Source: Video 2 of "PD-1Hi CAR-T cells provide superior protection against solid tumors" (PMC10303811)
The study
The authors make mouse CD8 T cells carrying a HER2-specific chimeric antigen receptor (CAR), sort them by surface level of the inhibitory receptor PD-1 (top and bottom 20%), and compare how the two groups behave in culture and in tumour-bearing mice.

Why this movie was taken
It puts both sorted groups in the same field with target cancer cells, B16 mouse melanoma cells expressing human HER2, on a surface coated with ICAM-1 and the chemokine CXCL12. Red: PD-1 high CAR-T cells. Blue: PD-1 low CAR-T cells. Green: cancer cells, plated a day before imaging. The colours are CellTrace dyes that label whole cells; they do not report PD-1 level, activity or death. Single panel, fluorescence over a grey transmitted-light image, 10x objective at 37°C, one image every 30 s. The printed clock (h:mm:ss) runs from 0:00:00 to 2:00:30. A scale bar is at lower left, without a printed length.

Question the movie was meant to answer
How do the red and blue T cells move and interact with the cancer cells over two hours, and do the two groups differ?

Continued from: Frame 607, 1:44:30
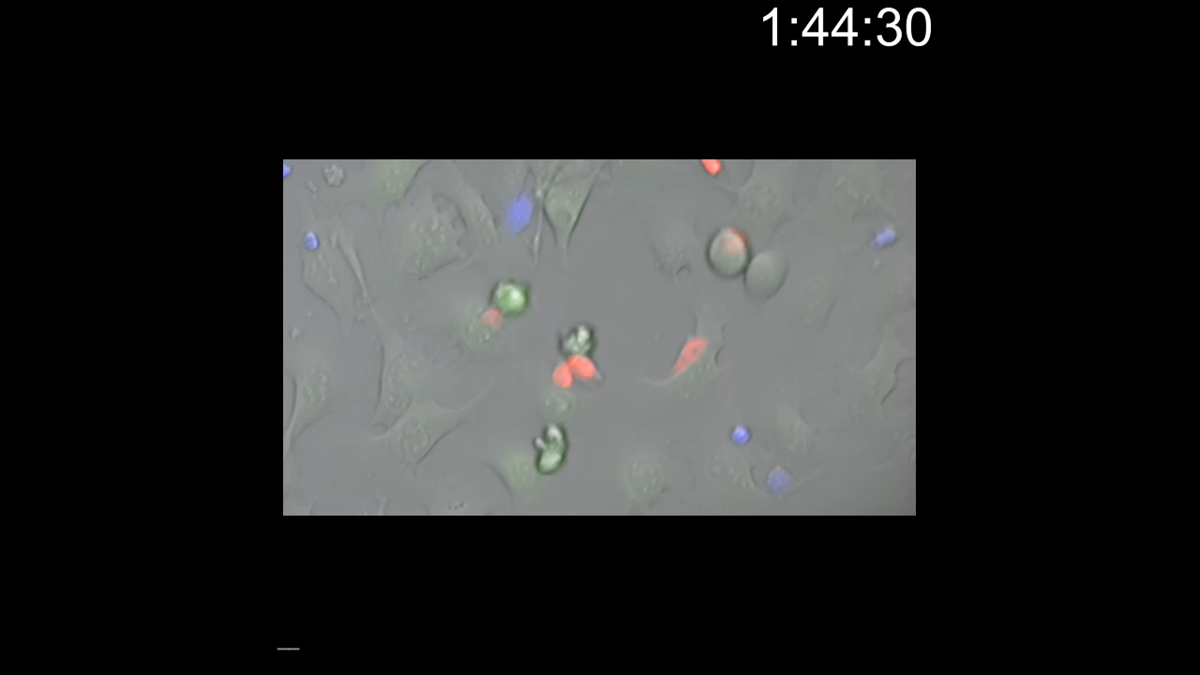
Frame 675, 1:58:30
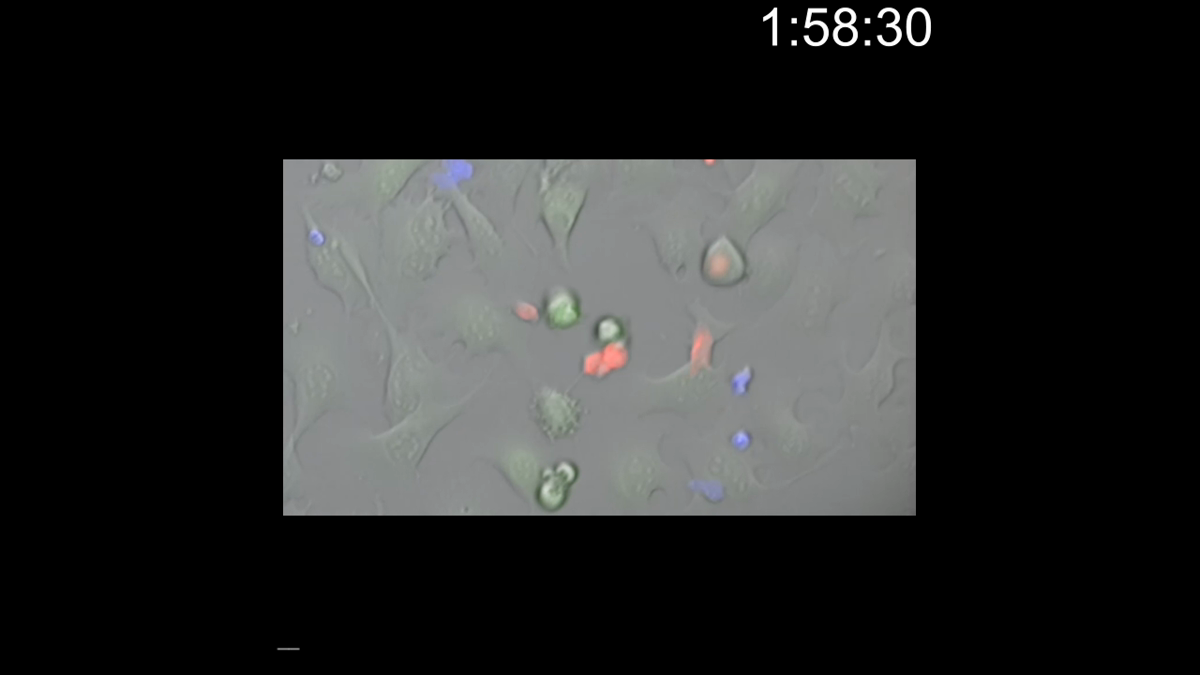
A PD-1 high CAR-T cell from the central cluster overlaps the edge of the flat melanoma cell below it by 1:45:00 and stays there for about seven minutes. The target's margin turns granular by 1:48:00, by 1:51:30 it is ringed with granules, and by 1:58:30 it has contracted to a spiky patch, while the T cell has rejoined its partner at the central target. The earlier fresh target showed the same ring before collapsing, so a fast lytic hit is likely. The ring is probably blebs and retraction fibres, though neighbouring dying cells might contribute.

The T-cell-free half of the second target flattens by 1:51:30, and such respreading favours division. Its sister stays thick but becomes pointed, perhaps re-adhering. The PD-1 high dye moves from a cap at the sister's edge to a blurred disc at its centre by 1:46:30, so that T cell now lies over or under it, or possibly inside it.

The repolarised PD-1 low cell crawls inward for several body lengths, confirming a persistent heading. The round one goes nowhere. The bright spherical target slides more than one diameter, mostly after 1:49:00, as expected of weak anchorage.

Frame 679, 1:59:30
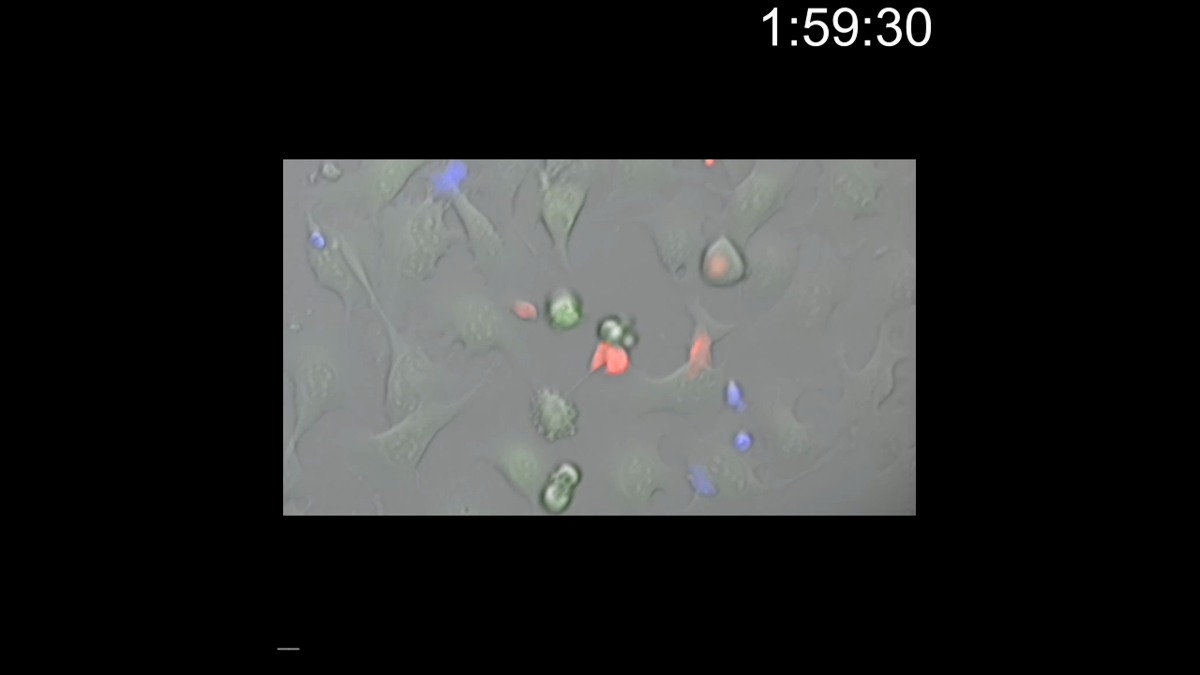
The collapsed central target is still blebbing at its cortex while PD-1 high cells hold it. A small lobe emerges on its free side by 1:59:00 and is larger by 1:59:30, probably where pressure lifts membrane off a weakened cortex. Late apoptosis fits, and the remaining dye argues against lysis.

Of the two PD-1 high cells, one stays round while the other tapers and then draws up against the target. A thin strand runs from its narrow end toward the spiky melanoma cell below. It is probably a membrane tether or uropod left from the earlier contact, which would support this cell as the attacker, but a melanoma retraction fibre is possible. That injured cell keeps its spikes without rounding further.

The first target's side lobe folds in, leaving a bean-shaped body. The PD-1 low cell above the round one crawls under one body length toward it and becomes tapered, while the upper PD-1 low cell compacts near a melanoma tip. The pointed sister cell does not change, so its fate stays open.

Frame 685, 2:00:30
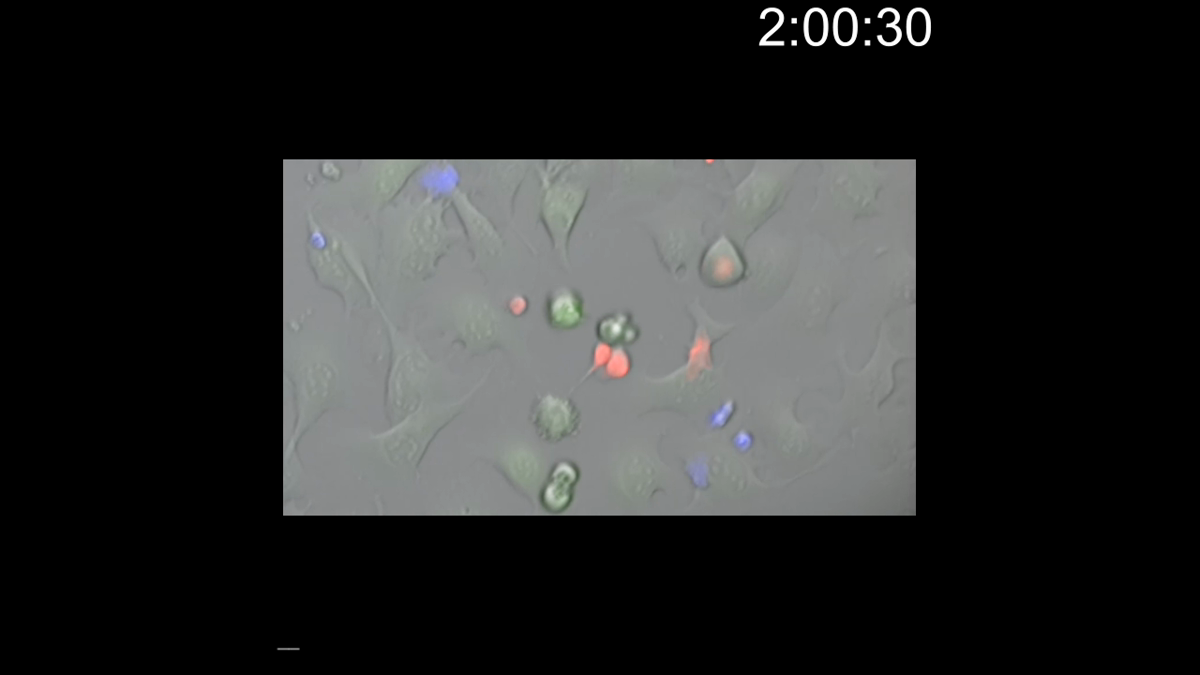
The PD-1 high cell with the thin strand pulls its body together against the collapsed central target. Its dye now runs visibly into the base of the strand, which favours a T-cell uropod or membrane tether over a melanoma retraction fibre. The strand still points toward the spiky melanoma cell, which becomes rounder with shorter spikes by 2:00:30, so its injury probably continues. The central target's lobes rearrange but it keeps its dye.

The dim PD-1 high cell retracts its pointed end, rounds up and moves slightly further from its bright spherical target, so it is no longer clearly engaged. The searching PD-1 low cell comes nearer to the stationary round one but turns to one side, mostly after 2:00:00, and the two do not touch.

At the end, most visible target injury has occurred beside PD-1 high cells, while most PD-1 low cells have searched. The exception is a compact PD-1 low cell that still sits on the spread melanoma cell it reached by about 0:23:30. Uncertain attribution and few cells in one field prevent a ranking of killing ability.

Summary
CAR-T cells alternate between crawling, probably on ICAM-1, and stopping on melanoma cells, where CAR binding to HER2 can trigger granule-mediated killing. At 0:00:00 the T cells are scattered among mostly spread targets. The first injured target, held by two PD-1 high cells, retracts by about 0:20:00 and then blebs. The central target follows from 0:40:30 and is a blebbing, detached body by 0:49:30, after long PD-1 low contact at one end and PD-1 high contact at its tail since about 0:33:30. A third turns granular from about 1:00:00 with PD-1 high cells on it and collapses by 1:16:00. A fourth turns granular by 1:48:00, within about three minutes of PD-1 high contact, and contracts by 1:58:30. Retraction, rounding and blebbing fit apoptosis, probably through caspase-driven actomyosin contraction, and retained dye argues against lysis. A further target loses its nuclear outlines near 0:32:00, rounds up, pinches in two by 1:25:00, and one half respreads by 1:51:30, so it probably divided. Many other targets stay spread to the end.

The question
The movie answers partly. It shows clearly that both groups crawl, probe and hold targets, but only suggests a difference. PD-1 high cells form clusters (1:02:00, 1:32:30, 2:00:30) and were beside three of the four probable killings with no PD-1 low cell. Both groups touched the central target before its injury (0:42:30 to 0:49:30), so that death cannot be assigned. Long contact occurs in both groups and does not ensure killing: one PD-1 low cell sits on a spread melanoma cell from about 0:23:30 to the end, and an elongated PD-1 high cell stays beside another throughout. Most other PD-1 low cells made short visits and kept moving, except one round cell that probably drifted. A few cells in one field, unequal encounters and no death or activation marker prevent ranking speed or killing. High PD-1 at least did not prevent engagement.

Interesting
PD-1 high cells stay with targets that have already collapsed. Two gather at the central one by 1:16:00 and hold it at 2:00:30, despite one excursion. Persistent HER2 or adhesion could delay their search. The retention is clear; its cause is a guess. Caspase-inhibited targets, HER2-negative corpses and T-cell calcium imaging would test it.

One melanoma cell apparently divides under a PD-1 high cell attached since about 0:34:00, after a weakly dyed T cell also crossed it. Its nuclear outlines fade as contraction begins, so the rounding was probably mitotic, although reversible nuclear envelope rupture by T cells is known in B16 (PMC8410835). Low HER2, PD-L1 inhibition or an exhausted T cell could explain survival. Division is likely, resistance less certain. A chromatin marker, HER2 and PD-L1 staining, and PD-1 blockade would help.

T cells converge on shared targets: both groups at the central one, and PD-1 high cells at 1:02:00 and 1:32:30. This could reflect chemokine recruitment and let sublethal hits add up, as in other B16 cultures (PMC8410835). Chance is possible with so few cells. Tracking against randomised paths, chemokine-receptor blockade and a target caspase reporter would separate these.

